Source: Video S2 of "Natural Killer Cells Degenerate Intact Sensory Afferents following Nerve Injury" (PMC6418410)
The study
The authors ask how natural killer (NK) cells, a type of cytotoxic immune cell, interact with mouse sensory neurons from dorsal root ganglia (DRG), in culture and after peripheral nerve injury.

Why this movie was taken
It belongs to a set of live co-culture recordings comparing embryonic (E15) and adult DRG neurons, cultured for about one day. This file is most likely the adult one, judged from file order and the large cell bodies; the frames carry no label for age. Neurons are labelled with the membrane dye DiI (magenta). NK cells (green, YFP) come from the spleens of adult NKp46-YFP mice, were stimulated with IL-2 for 48 h, and were added just before imaging. Grey is the transmitted-light (DIC) image. Single panel, single confocal z section, 37°C. The printed clock runs from 0 to 199 min over 200 frames, about 1 min per frame. Scale bar 50 µm.

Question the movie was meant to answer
How do stimulated NK cells move and contact the neurons, and what, if anything, happens to the neurites and cell bodies over time?

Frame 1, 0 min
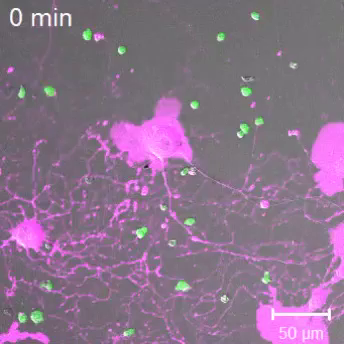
Dissociated DRG sensory neurons are regrowing processes in culture, and IL-2-stimulated NK cells have just been added to them. Dissociation cuts every axon, so if these are adult neurons, as seems likely, they are also injured cells in a regenerative state. DiI fills their membranes, showing large cell bodies, one about 30 µm across and others larger or clumped, with branching neurites that overlap in a mesh. NK cells, marked by YFP and only about 8 µm wide, crawl and sample surfaces. In other settings, they weigh activating signals, such as stress ligands bound by NKG2D, against inhibitory MHC class I signals, and can then release perforin and granzymes at a contact. IL-2 primes this response. The experiment asks whether they find these neurons, linger, and damage the neurites, the cell bodies or both.

At the start, the NK cells are scattered, mostly single and rounded or slightly elongated, with many in neurite-free areas, so they have not massed on the neurons. A few lie beside neurites or near the central cell body, but one still image cannot separate binding from chance proximity. The main neurites look continuous. Beads, gaps and loose DiI-positive fragments are already present, so these alone cannot be blamed on NK attack; some gaps may be neurites leaving the optical section.

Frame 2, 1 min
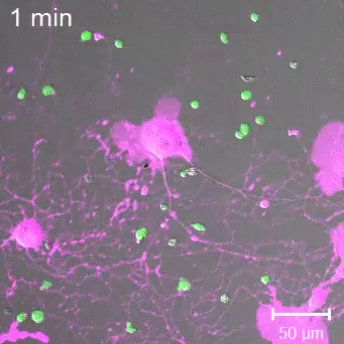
The NK cells are already crawling, each at its own pace and direction, which fits active searching rather than drift of the medium. The fastest clear mover, close to the central neuron's main neurite, stretches into a spindle and advances about 9 µm, roughly one body length. Another, in neurite-free space, moves about 6 µm, while several hardly shift. In other systems lymphocytes crawl at similar speeds, with actin pushing the front forward and myosin squeezing the rear. Differences between cells may reflect adhesion, activation or viability.

The small NK cell beside the main neurite and the one below the central cell body stay in place. They may be holding on, but cells far from any neurite are just as still, so one minute cannot show a stable contact.

The neurites keep their course and continuity. The paler lobes of the central cell body probably reflect a slight focus shift, since DiI should not leave membrane this fast and the outline persists.

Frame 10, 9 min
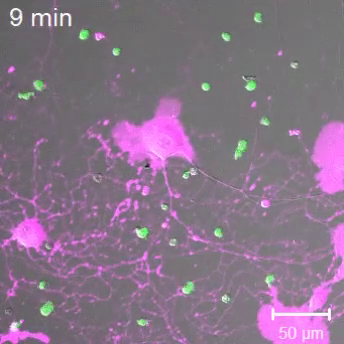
The NK cells are still searching, in a stop-and-go way, and have not gathered on the neurons. The fast cell near the central neuron's main neurite has rounded up and covered only about 18 µm in eight minutes, far below its first-minute pace. One cell near the central cell body moves about 15–20 µm away from it, so proximity alone did not hold or attract it. A touching NK pair shifts about 14 µm toward the neurite mesh, mostly in the first few minutes, then stays together.

Candidate contacts are few. One NK cell now abuts the lower neuronal cluster's process. The cells beside the main neurite and below the central cell body have held position for nine minutes, but so have dim cells far from neurites, so they may be adherent or simply inactive.

The neurites and cell bodies remain intact. If lytic granules are being released, no structural damage shows yet.

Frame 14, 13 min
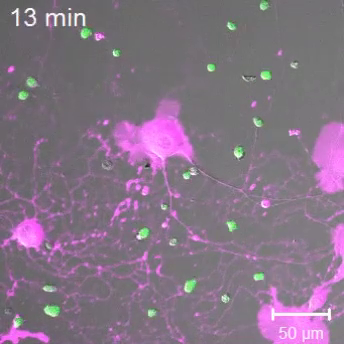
The NK cells still make brief, reversible contacts and have not committed to the neurons. The cell abutting the lower cluster's process held there until about 12 min, then moved roughly 8–10 µm off, leaving the process intact. Probably it received too little activating signal, or too much inhibition, to form a stable synapse. Another moves about 6 µm onto the end of a fine neurite rising from the mesh, a new candidate contact.

In neurite-free space, one cell stretches at 11 min and covers about 16 µm in total, rounding up again, consistent with active crawling. Several others share its general direction; since some stay round, weak flow could contribute, though cells moving the opposite way argue against drift alone. The supposed touching pair becomes one compact, rough-edged body by 11 min, so it may have been a single elongated cell that contracted, or two now overlapping.

The two long-stationary cells near the central neuron remain put, and its neurites and cell body show no damage.

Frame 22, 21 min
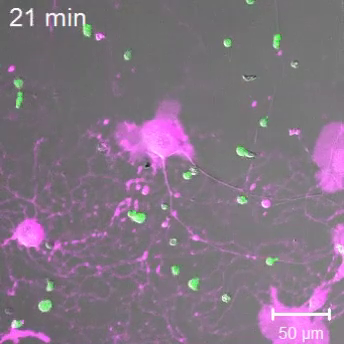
Several NK cells have now moved from open substrate onto or close to neurites, though mostly as fresh, short contacts. One crawls about 17 µm to the far stretch of the central neuron's main neurite and flattens along it. Another, static until about 18 min, elongates toward beaded neurites below the cell body, and a third climbs about 24 µm toward the fine process joining the central neuron to its neighbour. This could be adhesion or early recognition; chance encounter fits equally well. A fourth crosses the mesh, covering about 40 µm without stopping, so touching neurites does not itself arrest NK cells.

Two round cells in open space travel in parallel, each about 26 µm, and others share that heading. Passive drift therefore probably contributes more than I first allowed, although shape changes and one cell moving crosswise still show active crawling.

The main neurites and cell bodies remain intact. Parts of the fine mesh look fainter and more broken, but also away from NK cells, so a focus change is as likely as damage.

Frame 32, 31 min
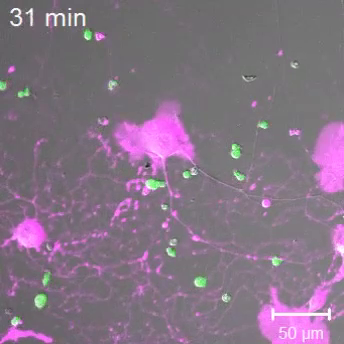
The NK cells are now following neurites as well as crossing them, but contact still does not decide whether they stay. One crawls about 30 µm up the beaded neurites below the central cell body, pausing among DiI-positive swellings, then stretches its front toward the main neurite. The swellings it passed largely remain, so they may guide or hold the cell, but this is not yet damage. The cell on the far main neurite lingers within about 10 µm for ten minutes, the better candidate for adhesion or recognition. In contrast, the cell at the fine connecting process crosses it and leaves by 29–31 min; the process stays continuous.

Another NK cell stops beside a dim, stationary cell rather than a neuron, so arrest is not specific to neurites. Two cells leave the field in roughly one direction while another moves oppositely, about 29 µm toward the central neuron, so uniform flow cannot explain the motion.

Main neurites and cell bodies show no clear injury.

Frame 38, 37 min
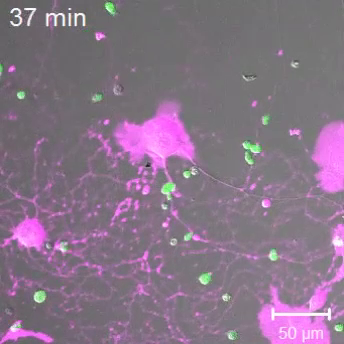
The NK cells are now engaging the central neuron's main neurite more directly. The cell that had stretched toward it reaches it by about 33–34 min, then stops crawling and stays draped over the neurite, changing shape and extending a narrow lobe along it. This probably reflects adhesion, perhaps early synapse formation, but three or four minutes cannot show killing. A second NK cell leaves the dim cell it had paused beside and travels about 20 µm to a swelling on the same neurite. The cell farther along still shifts only a few micrometres, while another climbs about 30 µm to beaded neurites beside the left neuron.

Three NK cells gather against the fine side branch that rises from the connecting process, and by 37 min one lies over the branch. Activated lymphocytes often adhere to one another, so this gathering may reflect NK–NK adhesion as much as neuronal recognition. Another brushes a DiI-positive fragment and leaves it behind. A round cell without visible YFP crawls about 30 µm past the margin of the central soma, briefly meeting an NK cell at 34–35 min, so a motile cell type outside the reporter is probably present too.

The visible neurites and cell bodies show no new break; the draped NK cell hides the stretch beneath it.

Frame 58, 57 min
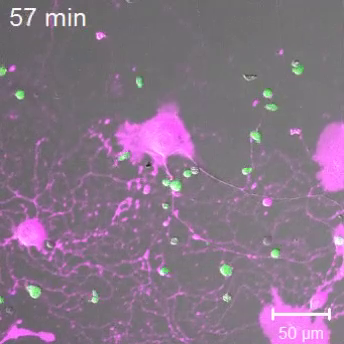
Contact durations are now diverging: a few NK cells stay on neurites while the others keep sampling and leaving. On the central neuron's main neurite, the large NK cell has kept its contact for about 23 minutes and become more compact, and the cell on the far stretch has shifted only about 2 µm. This strengthens the case for adhesion or recognition there. The narrow lobe I described at 37 min was probably a separate, small NK cell, now distinct beside the large one.

The three-cell group at the side branch loosens by about 47 min, but one member stays on the branch. It has held there for about 20 minutes, ruffled at 48–50 min with small DiI-positive flecks at its edge, while the thin process continues beyond it. In contrast, the cell at the swelling left after about 40 min, touched the fine connecting process near 54 min and moved onto the base of this same side branch, leaving both intact. Another NK cell left the beaded neurites beside the left neuron and travelled roughly 100 µm to the central cell body's margin, a fresh soma contact that could be chance.

No clear neurite break or cell-body collapse follows, though killing may need longer.

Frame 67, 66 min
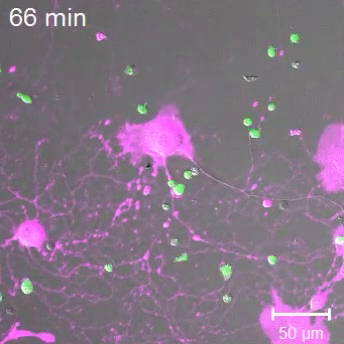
The soma contact proves transient: the NK cell at the central neuron's margin crawls across the cell body, overlapping it from about 59 to 64 min, and emerges at its upper edge by 65 min after a path of roughly 60 µm. One optical section cannot show whether it passed over or under, but contact with a large patch of soma did not arrest it. On artificial surfaces, integrin LFA-1 ligation favours NK migration while NKG2D ligation gives a stop signal (PMC2707003), so activating signals were probably too weak here or inhibition prevailed. The soma persists, arguing against rapid lysis.

On the side branch, the long-staying NK cell now faces a change in the neurite. The thin process beyond it, smooth at 57 min, starts a DiI-positive bead at the NK cell's edge at 62–63 min, which brightens by 66 min. Local pulling or early axonal beading would both look like this. A second NK cell climbs about 40 µm along the branch, touches the first from about 62 min and is pulling clear by 66 min; the proximal branch persists.

On the main neurite, the large NK cell and its small companion creep only a few micrometres, extending contact to about 33 min. The cell farther along shifts about 7 µm but stays close. Neither contact is followed by visible breakage.

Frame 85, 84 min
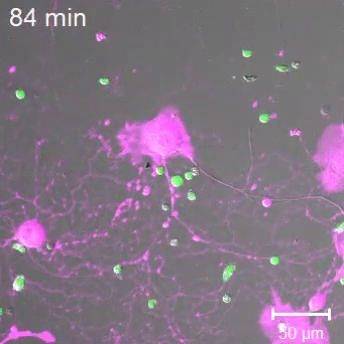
The side branch now loses its outer end during NK contact, the first convincing neurite break. From 66 to 77 min the thread beyond the NK cell fades while the DiI-positive bead at the cell's edge brightens. The bead stays attached as the NK cell crawls off and moves about 10 µm, leaving a clear gap and a branch ending roughly 12 µm short of its former reach. Membrane pulled off by the NK cell, contact-triggered axon degeneration or spontaneous loss of a fine tip could explain it; the proximal branch survives, so damage does not spread.

On the central neuron's main neurite, the large NK cell has stayed for about 50 minutes and crept about 7 µm toward the cell body, exposing a stretch that is still continuous, though swollen. Its small companion crossed the neurite by 69 min and settled beneath the cell body. Another NK cell climbs about 55 µm, crosses the same neurite near 72 min and stops close by, a local gathering that could reflect NK–NK attraction.

The cell that crossed the central soma leaves the field at roughly 8 µm/min. The soma persists, but its thin upper lobe has drawn in by several micrometres since the start, with no NK cell lying on it, so spontaneous membrane movement or focus is likelier than attack. Below the left neuron, a fine neurite looks fainter; early fragmentation, focus or bleaching could explain it.

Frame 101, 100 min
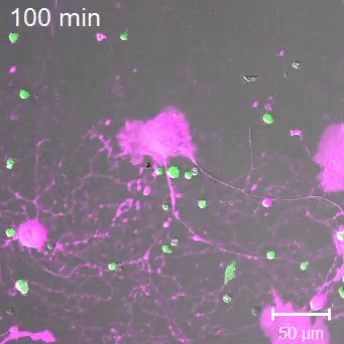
NK cells are now visiting cell bodies repeatedly, but their visits stay short and leave the neurons standing. One glides around the outer margin of the left neuron and moves off by about 92 min; a second travels roughly 70 µm from the field edge and touches the same soma by 97–100 min. The NK cell overlapping the lower cluster probably crosses it, emerging near 92 min and reaching the far main neurite. These somata keep their outlines, so contact has caused no visible lysis. A shared route could reflect a common adhesive path or local cue, or chance.

On the central neuron's main neurite, the large NK cell creeps another 8 µm to the base of the neurite, at the soma. The stretch it vacated remains continuous, so more than an hour of contact has not severed it. The nearby recruit drifts about 12 µm away, while another crosses the mesh and stops beside a dim cell.

The faint neurite below the left neuron is still traceable, which weakens my suspicion of fragmentation there.

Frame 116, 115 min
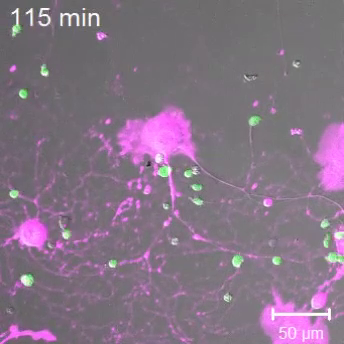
The NK cells now concentrate around some neuronal structures, but the contacts keep shifting. On the central neuron, the large NK cell slides about 8 µm across the base of the main neurite. Its small companion moves up onto the soma margin, where its YFP overlaps the soma's DiI, so it lies over or under the neuron's edge and has not clearly lost its reporter. The cell that had paused beside a dim cell crosses this neurite and joins a loose group near its base. Farther along, a long-elongated NK cell reaches the neurite and rounds up only at 112–115 min. Around the process at the right edge, visible NK cells rise from about two to five, consistent with local adhesion, a cue or NK–NK attraction.

At the side branch, the NK cell lets go of the DiI-positive bead at about 111–113 min, crawls roughly 10 µm back and takes hold of the branch's free end by 114 min, leaving the bead behind. This return fits adhesion to the neurite itself, though chance is possible.

The left neuron's soma contact ends within minutes. Another NK cell, attached to a YFP-negative body, travels about 75 µm in 10 minutes across its beaded neurites. That body leads, so it may be a motile cell rather than dragged debris.

The somata and main neurites remain intact, so this gathering has not yet produced visible damage.

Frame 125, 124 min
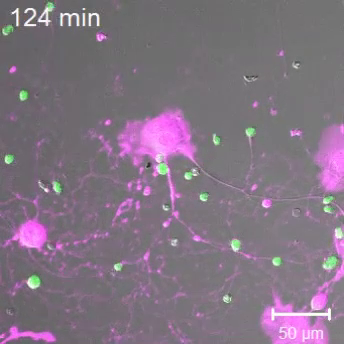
The gatherings of NK cells around neuronal structures are loosening, so most were passing encounters. Two cells leave the group at the right edge and crawl about 20–30 µm up to the fine connecting process, where they now sit. Another leaves the loose group near the central soma, crosses this process around 118–120 min and ends about 45 µm away. The process stays continuous.

A few contacts do persist. The NK cell that rounded up on the far main neurite stretches across it at 116–118 min and then stays draped over it, probably adhering. Its neighbour and the large cell at the neurite's base barely move.

At the side branch, the NK cell capping the free end shifts about 10 µm down, with no bare tip showing beyond it. DiI gathers in the process just behind the cell by 124 min, as expected if the tip is shortening and its membrane collecting into a swelling. Retraction is therefore likelier than simple covering, whether the NK cell drives it or only follows.

The fine mesh and one neurite branch touched by an NK cell look fainter, but so does mesh without NK cells, so a focus change is likelier than injury. The somata keep their outlines.

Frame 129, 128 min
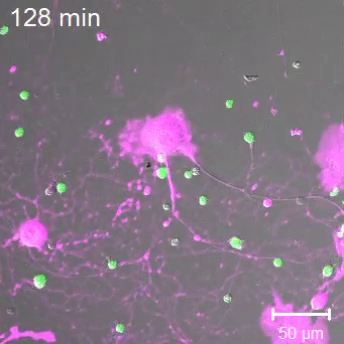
The two NK cells on the fine connecting process part company, showing that even a shared contact there is loose. One climbs about 8–10 µm to the margin of the right-hand neuron by 127 min; the other stretches along the process and has almost left the field by 128 min. The stretch they uncover is continuous, and a round YFP-negative cell has moved onto this process too.

The side branch is more interesting. Its NK cell descends another 5 µm, again leaving no bare tip beyond it. Its total shift, about 15 µm, now exceeds its own width, so simple covering fits less well. The tip is probably retracting with the cell, though active pulling, spontaneous withdrawal or a tip out of focus all remain possible.

On the far main neurite, the draped NK cell stays and broadens with ragged edges, consistent with continued adhesion. Mesh and neurites that looked faint at 124 min are clearer again, supporting a focus change over injury. The somata remain intact.

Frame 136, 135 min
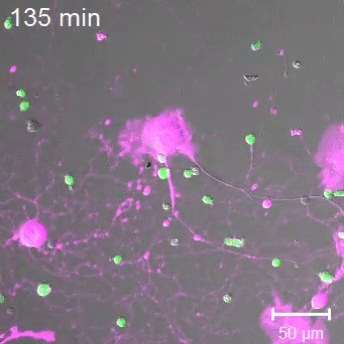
The NK cells keep probing neurites without new visible damage. On the mesh branch between the left and central neurons, an NK cell that has sat at the end of the bright segment for most of an hour moves about 6 µm onto it, toward the branch point. At 132 min the segment's end shows bare beside the cell, in the same place as before, so the cell is crawling over the neurite rather than shortening it. On the side branch, the NK cell descends only 1–2 µm, so the retraction there has slowed.

On the far main neurite, the draped NK profile stretches to about 18 µm along it, possibly as two cells in contact, while the neurite stays continuous. The NK cell at the central neuron's base holds.

The YFP-negative cell leaves its NK neighbour and travels nearly 60 µm across fine neurites, which shows it is motile on its own. A free NK cell covers a similar distance away from neurites, so the NK cells that stay put are not explained by a general loss of motility. The somata remain intact.

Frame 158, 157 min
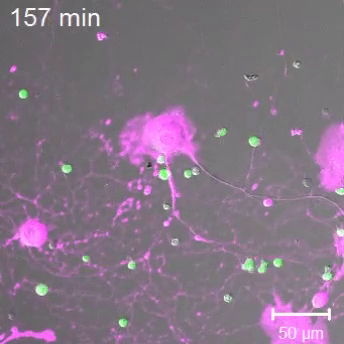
The NK cells are now gathering on the far stretch of the central neuron's main neurite, and one begins to deform it. The draped cell, a single compact body by 142 min and so probably not two cells, creeps about 23 µm outward. From about 153 min it crawls off to one side, and the neurite bends with it by several micrometres, so the cell is physically attached. The displaced stretch looks fainter along its old straight course, which fits sideways pulling, though a local break beneath the cell cannot yet be excluded. A second NK cell crawls in over the last seven minutes, making a close group of three; a neurite cue, NK–NK attraction or chance could bring them together.

On the mesh branch, the NK cell advances about 13 µm, with DiI-positive process visible on both sides of it, so it is crawling along an intact neurite. The side branch bends a few micrometres sideways with its NK cell, a second sign that these contacts can bear force.

Another NK cell crosses the fine connecting process without harming it. The base contact persists, and the somata remain intact.

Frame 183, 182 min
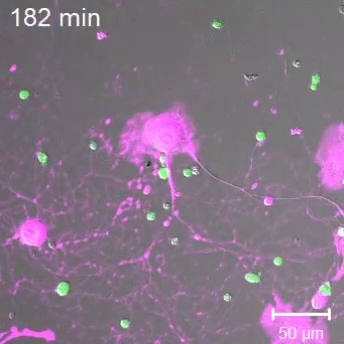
The NK cells reveal how firmly they can grip a neurite, and the neurites recover. On the far main neurite, the larger NK cell drags the thin shaft about 10 µm sideways by about 163–168 min. The straight course reappears by 173 min, with beaded DiI-positive strands still joining it to the NK cell at 182 min. This fits adhesive tugging and elastic recoil, leaving membrane tethers; severing is unlikely because the shaft is again traceable on both sides. Another NK cell leaves the group of three by about 161 min and travels some 160 µm away, crossing the fine connecting process without breaking it.

The mesh-branch NK cell departs between 174 and 178 min, uncovering a continuous process on both sides of its former position. On the side branch, the NK cell moves about 7 µm back outward and the branch tip follows, its DiI now gathered in a bright swelling against the cell. Attachment fits best, with the swelling resembling a retraction bulb.

The large cell at the central neuron's base has stayed with this neuron for nearly 150 minutes, beside an unbroken neurite. Another NK cell now drapes over the small round DiI-positive body by the lower cluster, a new contact. The large somata persist, so close contact alone has not produced visible killing.

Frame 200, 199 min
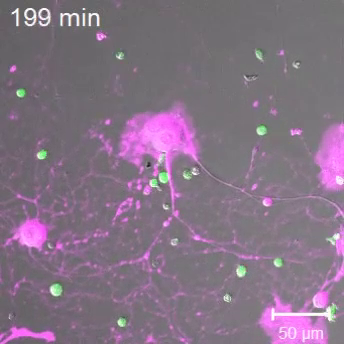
The NK cells end the recording still sampling and releasing neuronal surfaces. On the far main neurite, the strands linking shaft and NK cell let go at about 183–184 min and fold back by 186 min. They leave a thickened, beaded but continuous stretch, so pulling remodelled this neurite without cutting it. On the side branch, the swollen tip separates from its NK cell around 193–196 min and shifts back a few micrometres, probably releasing an adhesive pull; spontaneous withdrawal is possible. The cell draped over the small DiI-positive body crawls around it and departs by about 190 min, leaving it round.

At the central neuron's base, another NK cell climbs nearly 30 µm past DiI-positive beads and settles against the large cell by about 193 min. That cell has stayed with the neuron for about 165 minutes, and its small companion still overlaps the soma margin, yet neurite and soma persist. A dim NK cell crawls roughly 80 µm away.

Over 199 minutes, NK cells adhere, tug and help reshape or remove one fine branch end, while the main neurites and somata survive. Perhaps these neurons display too little activating ligand, or inhibition dominates; neither is measured here, and slower or non-structural injury remains possible.

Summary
IL-2-stimulated NK cells search by crawling and adhering reversibly. In other work, LFA-1 ligation favours NK migration, NKG2D ligation gives a stop signal, and inhibitory receptors reverse it (PMC2707003). Here NK cells move stop-and-go from the start, with the fastest reaching about 6–8 µm/min, and most cross or follow neurites and leave. One reaches the central neuron's main neurite at about 34 min, creeps to its base by 100 min and stays to 199 min; a small companion also remains, moving onto the soma margin by 110 min. Another stays near the far stretch from 21 min to the end. Soma visits are otherwise mostly short: one NK cell crosses the central soma at 59–64 min. Two neurites respond mechanically. A side branch loses its outer end during contact (62–77 min), then shortens with an NK cell at its tip (115–142 min). The far main neurite is pulled about 10 µm sideways (153–168 min) and springs back by 173 min.

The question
Largely answered for structure. The NK cells are clearly motile, and most contacts are brief, though a few last over two hours. Contact causes no visible soma lysis or lasting break in the main neurites: both the base and the tugged far stretch are continuous at 199 min. The exception is one fine branch end. The fine mesh also thins, but focus and bleaching contribute. In the paired embryonic recording (Video S1), by the same DiI measure, only about a quarter of the starting neurite pattern remains detectable by 180 min, against about half here, and its main neurites fragment visibly. Other work finds high Raet1 (NKG2D ligand) in embryonic but little in uninjured adult sensory neurons (PMC7047751), while NKG2D binding to neurites rises with time in culture (PMC12853809). Low ligand at about one day could therefore explain the survival, but no ligand, death marker or NK-free control is shown here.

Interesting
1. The side branch loses its tip in two steps. First, the distal thread fades as a DiI-positive bead grows at the NK cell's edge and moves off with it. Later, DiI gathers into a swelling behind the same NK cell as the branch becomes about 15 µm shorter than at 84 min. The NK cell may pull membrane away or trigger local degeneration. High confidence in the loss, low in cause. Test: z-stacks and axonal calcium imaging, with and without adhesion or perforin blockade.

2. NK cells can haul a neurite about 10 µm and let it recoil, leaving DiI-positive tethers until about 183 min and then a thickened, beaded stretch. Strong adhesion therefore need not cut a neurite. High confidence in pulling, low in whether granules were released. Test: degranulation reporters and LFA-1 blockade.

3. A YFP-negative body leads an attached NK cell about 75 µm in 10 minutes (105–115 min), stays with it to about 129 min, then crawls off alone. It may be a leukocyte lacking the reporter, or an NK cell with weak YFP. High confidence that it is motile, low in identity. Test: CD45 and NK1.1 staining, or sorted NK cells.

